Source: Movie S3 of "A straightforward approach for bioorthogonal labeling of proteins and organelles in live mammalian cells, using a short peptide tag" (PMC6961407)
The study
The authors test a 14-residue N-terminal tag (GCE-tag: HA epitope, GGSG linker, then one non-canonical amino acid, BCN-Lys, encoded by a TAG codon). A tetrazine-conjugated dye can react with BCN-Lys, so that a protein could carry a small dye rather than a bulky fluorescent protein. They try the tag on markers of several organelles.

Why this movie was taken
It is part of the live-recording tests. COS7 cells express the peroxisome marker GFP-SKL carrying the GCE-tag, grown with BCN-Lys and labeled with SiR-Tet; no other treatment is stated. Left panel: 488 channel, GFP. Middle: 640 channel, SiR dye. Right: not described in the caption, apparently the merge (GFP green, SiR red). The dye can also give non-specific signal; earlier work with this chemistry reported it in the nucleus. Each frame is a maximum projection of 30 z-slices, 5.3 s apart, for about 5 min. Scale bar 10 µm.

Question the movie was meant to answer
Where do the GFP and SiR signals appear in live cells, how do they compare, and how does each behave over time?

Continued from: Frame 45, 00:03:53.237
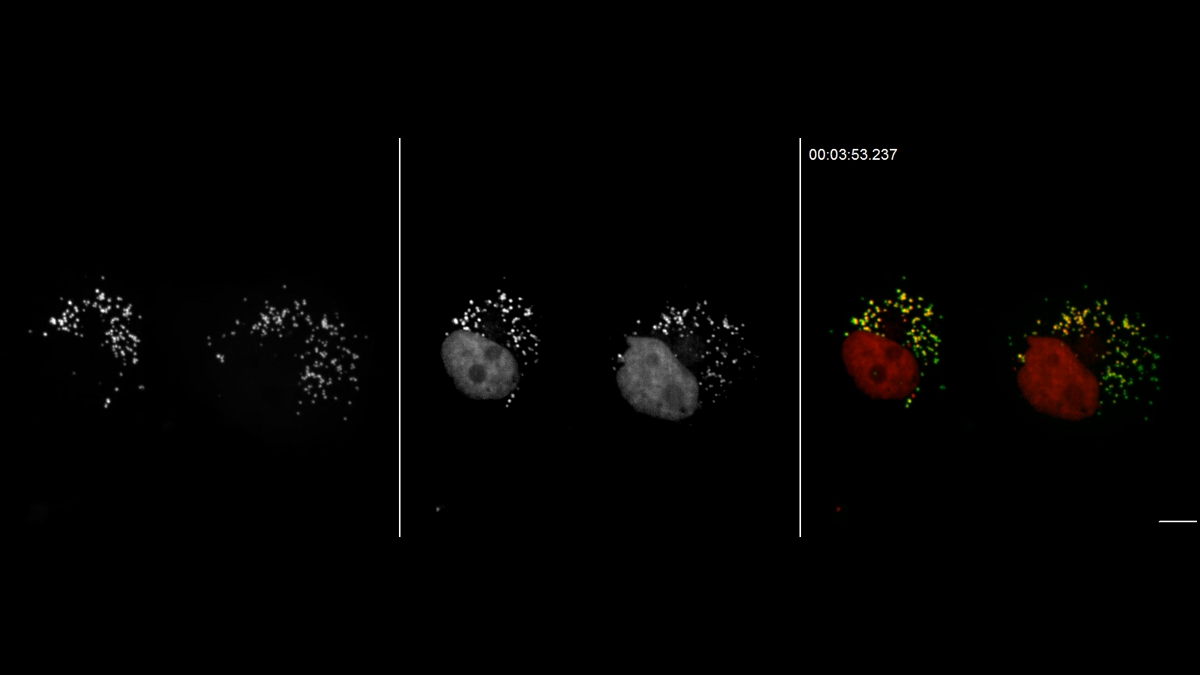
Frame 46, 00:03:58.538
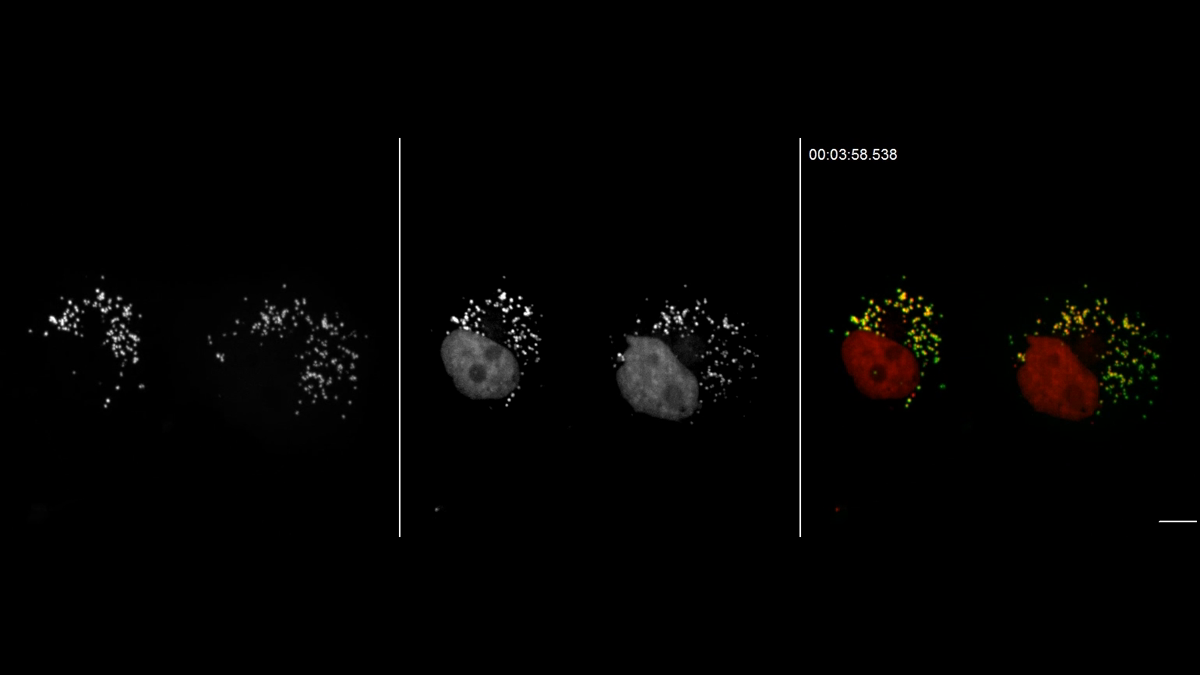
The outer peroxisomes regain SiR within this single 5.3 s step. The right cell's uppermost peroxisome, several along that cell's left margin, and the leftmost and outlying ones in the left cell all become detectable in SiR without moving appreciably. GFP brightens in the same step, by more than half in the left cell's leftmost peroxisome and in the punctum over the left nucleolus. Bleached dye would not return in separate organelles of two cells at once, import of newly labeled protein should be far slower, and neither would brighten GFP. A shift in focus that affects SiR more than GFP remains the likeliest cause, as with the earlier recoveries. The SiR-to-GFP ratio at the cell edges is therefore a poor measure of how much tagged protein carries dye.

The peroxisomes otherwise only jiggle: the row at the lower edge of the left nucleus stays resolved as separate spots, and no run is evident. Nuclear SiR stays stable and nucleolus-sparing.

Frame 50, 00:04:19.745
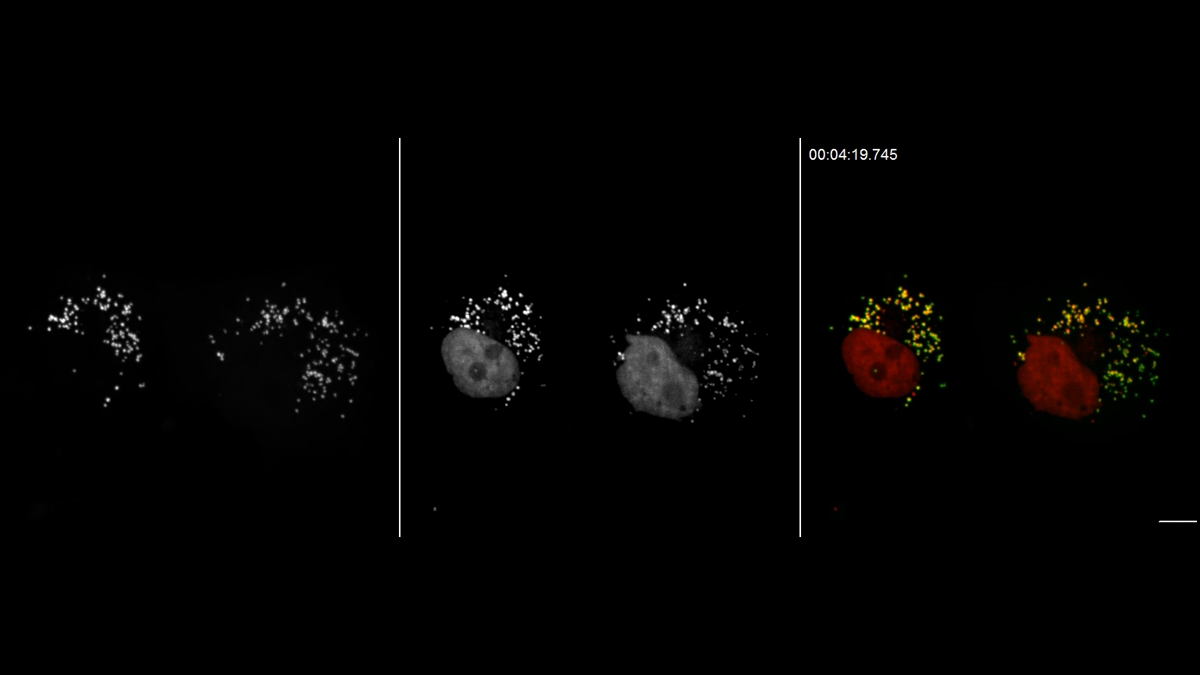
The peroxisomes hold their positions for another 21 s, with mostly submicron shifts and no clear run, so this stretch mainly tests the labels. The right cell's uppermost peroxisome keeps its regained SiR and looks more SiR-rich from about 4:14, and the punctum over the left nucleolus carries both signals throughout. A recovery that lasts several time points further supports a change in focus over bleaching, although the outlying peroxisome beside the left nucleus remains GFP-rich.

In the row at that nucleus's lower edge, one member keeps SiR without clear GFP at every time point, while its neighbours carry both. A separate dye-containing compartment, perhaps a lysosome, fits, but so does an aggregate; earlier COS7 work saw dense SiR dots when the suppressor tRNA was highly expressed [PMC6162220]. The row therefore need not be all peroxisomes.

In the right cell's outer group, several peroxisomes now lie in a straight row of about 4 µm, where they earlier formed a hook. Alignment on one microtubule is a plausible guess.

Nuclear SiR remains stable and nucleolus-sparing.

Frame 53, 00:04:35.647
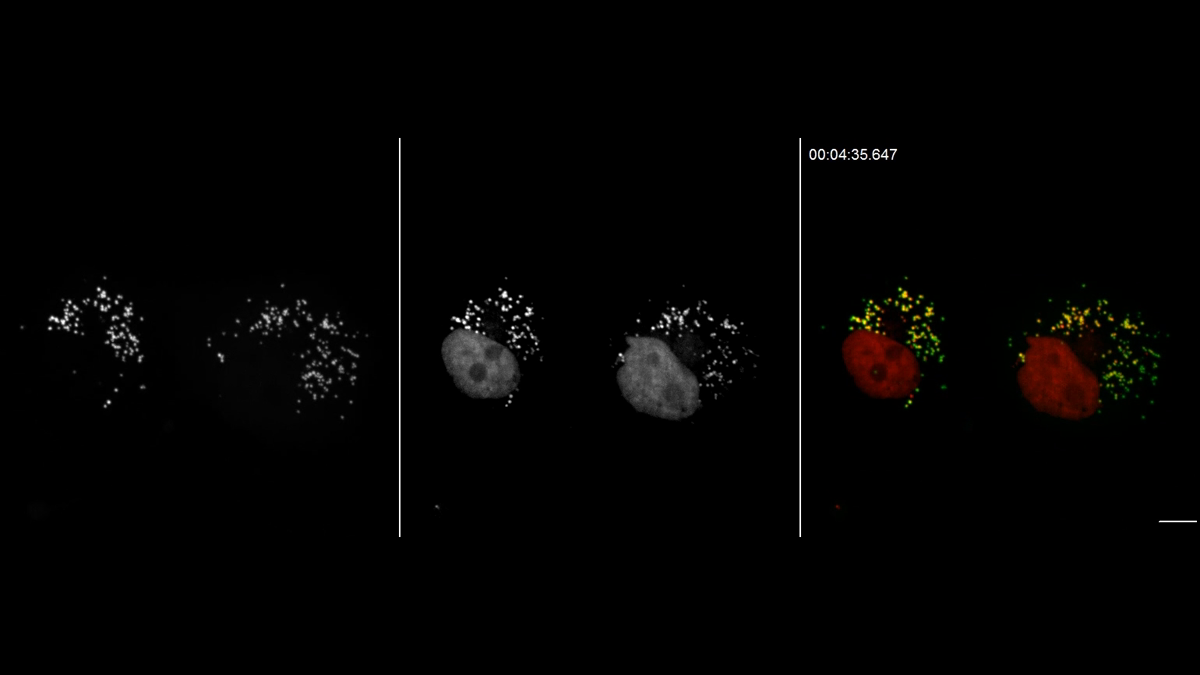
The leftmost peroxisome in the left cell makes the clearest directed move here, outward and away from the main group. It is almost still until 4:25, then travels about 2–2.5 µm over the next two steps, roughly 0.2 µm/s, while its neighbours only jiggle. A kinesin-driven run toward the cell edge is plausible, though no track is labeled. Its GFP dims as it goes, probably because it leaves the best-sampled depth, and its SiR is too weak to test whether the dye follows.

SiR also fades at the right cell's uppermost peroxisome, the outlying one beside the left nucleus and the punctum over the left nucleolus, with GFP still detectable in each. After several such dips and recoveries, another focus shift is likelier than bleaching, though this dip has not yet reversed.

The SiR-rich member of the lower row persists, still fitting a separate dye-containing compartment, and nuclear SiR is unchanged.

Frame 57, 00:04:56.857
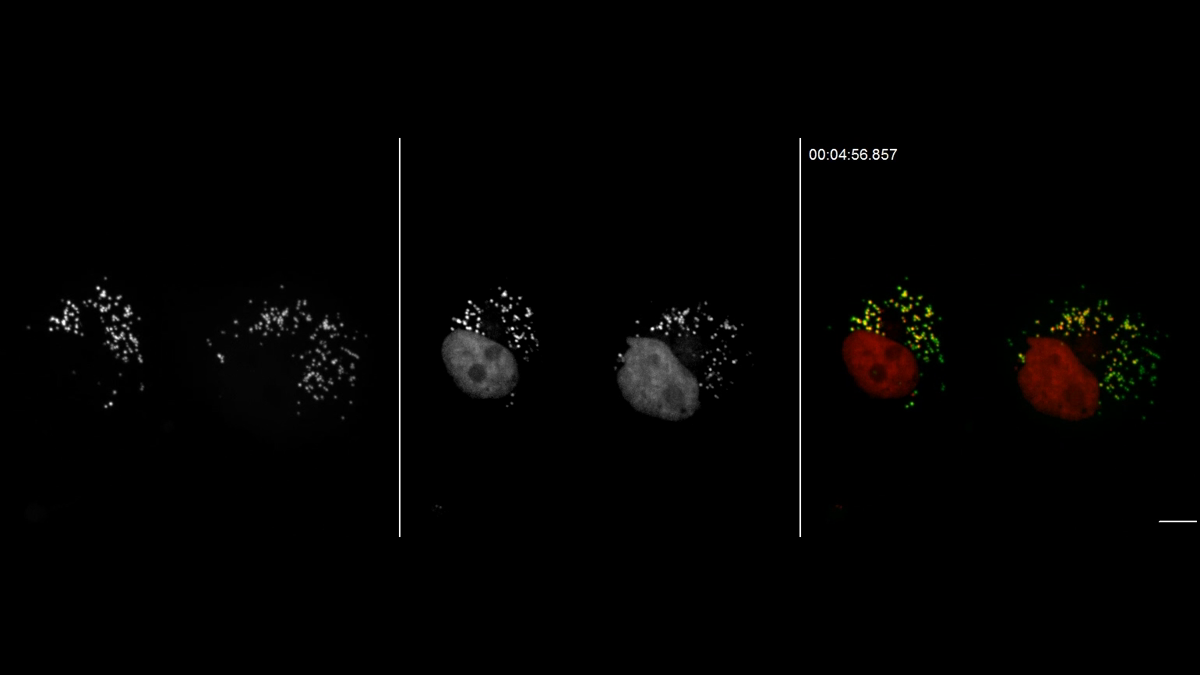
The left cell's leftmost peroxisome reverses direction. After its outward run it stays nearly still until about 4:46, then moves back toward the main group by about 0.65 µm in each of the last two steps, roughly 1.3 µm in all. At about 0.12 µm/s the return is slower than the outward run. A switch from kinesin to dynein on the same microtubule is plausible, but a pull through a tether would look similar. Most other peroxisomes only jiggle, so confinement with rare short moves describes the whole five minutes.

SiR is almost gone from the outer peroxisomes of both cells and also dims in the row below the left nucleus, while their GFP dims less. This dip has not reversed, so bleaching is possible, although the earlier recoveries and the shared GFP dimming still favour focus changes. The nuclei have lost only about a tenth of their SiR since the start, a slow fade that is probably bleaching, and still spare nucleoli.

Over this recording, SiR follows GFP on most peroxisomes, but its nuclear pool and SiR-only spots mean it is not a specific reporter by itself.

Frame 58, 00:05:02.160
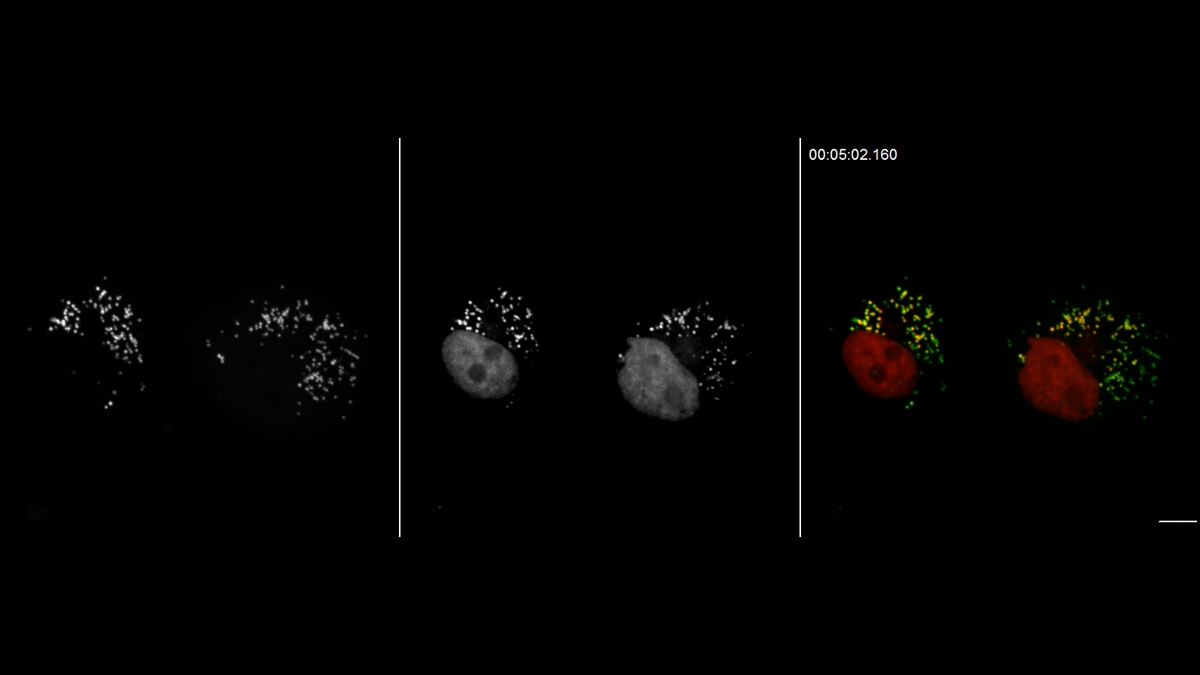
The peroxisomes end the recording as they spent most of it, confined and jiggling by well under a micron. The left cell's leftmost one moves about another half micron inward, so its return is a slow, continuing movement rather than one jump, whether motor-driven or drawn by a tether. In the upper left cell, a compact SiR cluster opens into a short two-lobed shape. This probably reflects overlapping peroxisomes shifting, since one step cannot show division.

SiR stays undetectable in the outermost peroxisomes of both cells, where GFP is dimmer but still visible. In the row below the left nucleus, the SiR spot without clear GFP nearly disappears, more sharply than its GFP-positive neighbours. Focus loss could explain both, as in earlier dips, but the movie ends without recovery, so bleaching remains possible. Fading also cannot identify that spot as a lysosome, an aggregate or something else.

Nuclear SiR hardly changes in this step and still spares nucleoli.

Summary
Two COS7 cells hold GFP-SKL in many separate peroxisomes, with little visible GFP in the cytosol, suggesting efficient matrix import. From other work, PEX5 carries SKL proteins in, and motors occasionally move peroxisomes along microtubules. Here most peroxisomes stay confined for five minutes, typically shifting about 0.15 µm per 5.3 s, probably held by crowding or tethers. A few make short runs of about 2–3 µm at 0.15–0.2 µm/s: one below the left nucleus (0:32–0:48), one that leaves a cluster in the right cell and then turns back (0:32–1:04), and the left cell's leftmost one, along the cell edge (1:20–1:30) and outward (4:25–4:36) before a slower return (4:46–5:02). Two neighbours below the left nucleus touch and separate repeatedly without lasting merging (1:51–3:53).

SiR marks most peroxisomes and moves with GFP. In outer ones of both cells it falls and recovers in step (lows near 0:11, 2:20 and 3:50, highs near 0:25, 1:17, 2:55 and 4:20), and GFP in some of them dims and brightens too, which favours focus changes. The last low, at 5:02, is the deepest and is not followed to recovery, so some bleaching may contribute. Nuclear SiR falls only about 10% and spares nucleoli.

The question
The movie answers partly. GFP lies in peroxisomes; SiR lies in nearly all of the same peroxisomes when they are in focus, and also in the nuclei, a faint haze beside them and occasional GFP-free spots (0:00, 1:20, 2:50, 4:20). Both signals move together, including through a reversal (0:32–1:04), supporting dye carried by the peroxisomal protein. GFP stays readable throughout, while SiR in outer peroxisomes swings with depth. Nuclear SiR lacks GFP, so it fits a non-specific pool; a companion movie of tagged Lamp1 shows a similar nucleolus-sparing nucleus. The movie cannot establish labeling specificity or efficiency, because no untagged or BCN-Lys-free control is shown and focus affects the SiR-to-GFP ratio.

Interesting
1. Peroxisomes far from the right nucleus look GFP-rich, but mostly when SiR is low. At the highs their SiR-to-GFP ratio is only about 10–15% below that of nearer ones; at 5:02 it is about nine times lower. Most of the difference is therefore probably focus, with little left for protein age or labeling. Confidence is moderate, as the bright spots may be display-limited. Fixed cells with multicolour beads would test it.

2. The left cell has brighter peroxisomal GFP, yet nuclear SiR is similar in both cells. The nuclear pool may therefore depend on something other than reporter amount. Other COS7 work supports this: nuclear SiR appears without any TAG reporter and halves when suppressor tRNA gene copies drop from four to one [PMC6162220]. With two cells, confidence is low. Many cells could be compared, with BCN-Lys omitted as a control.

3. Peroxisomes arc around a juxtanuclear area that lacks GFP puncta but contains the SiR haze. The haze may be dye held in Golgi or recycling endosomes near the centrosome, with these membranes excluding peroxisomes. The arrangement is clear; the identity is a guess. Golgi, endosome and centrosome markers would test it.

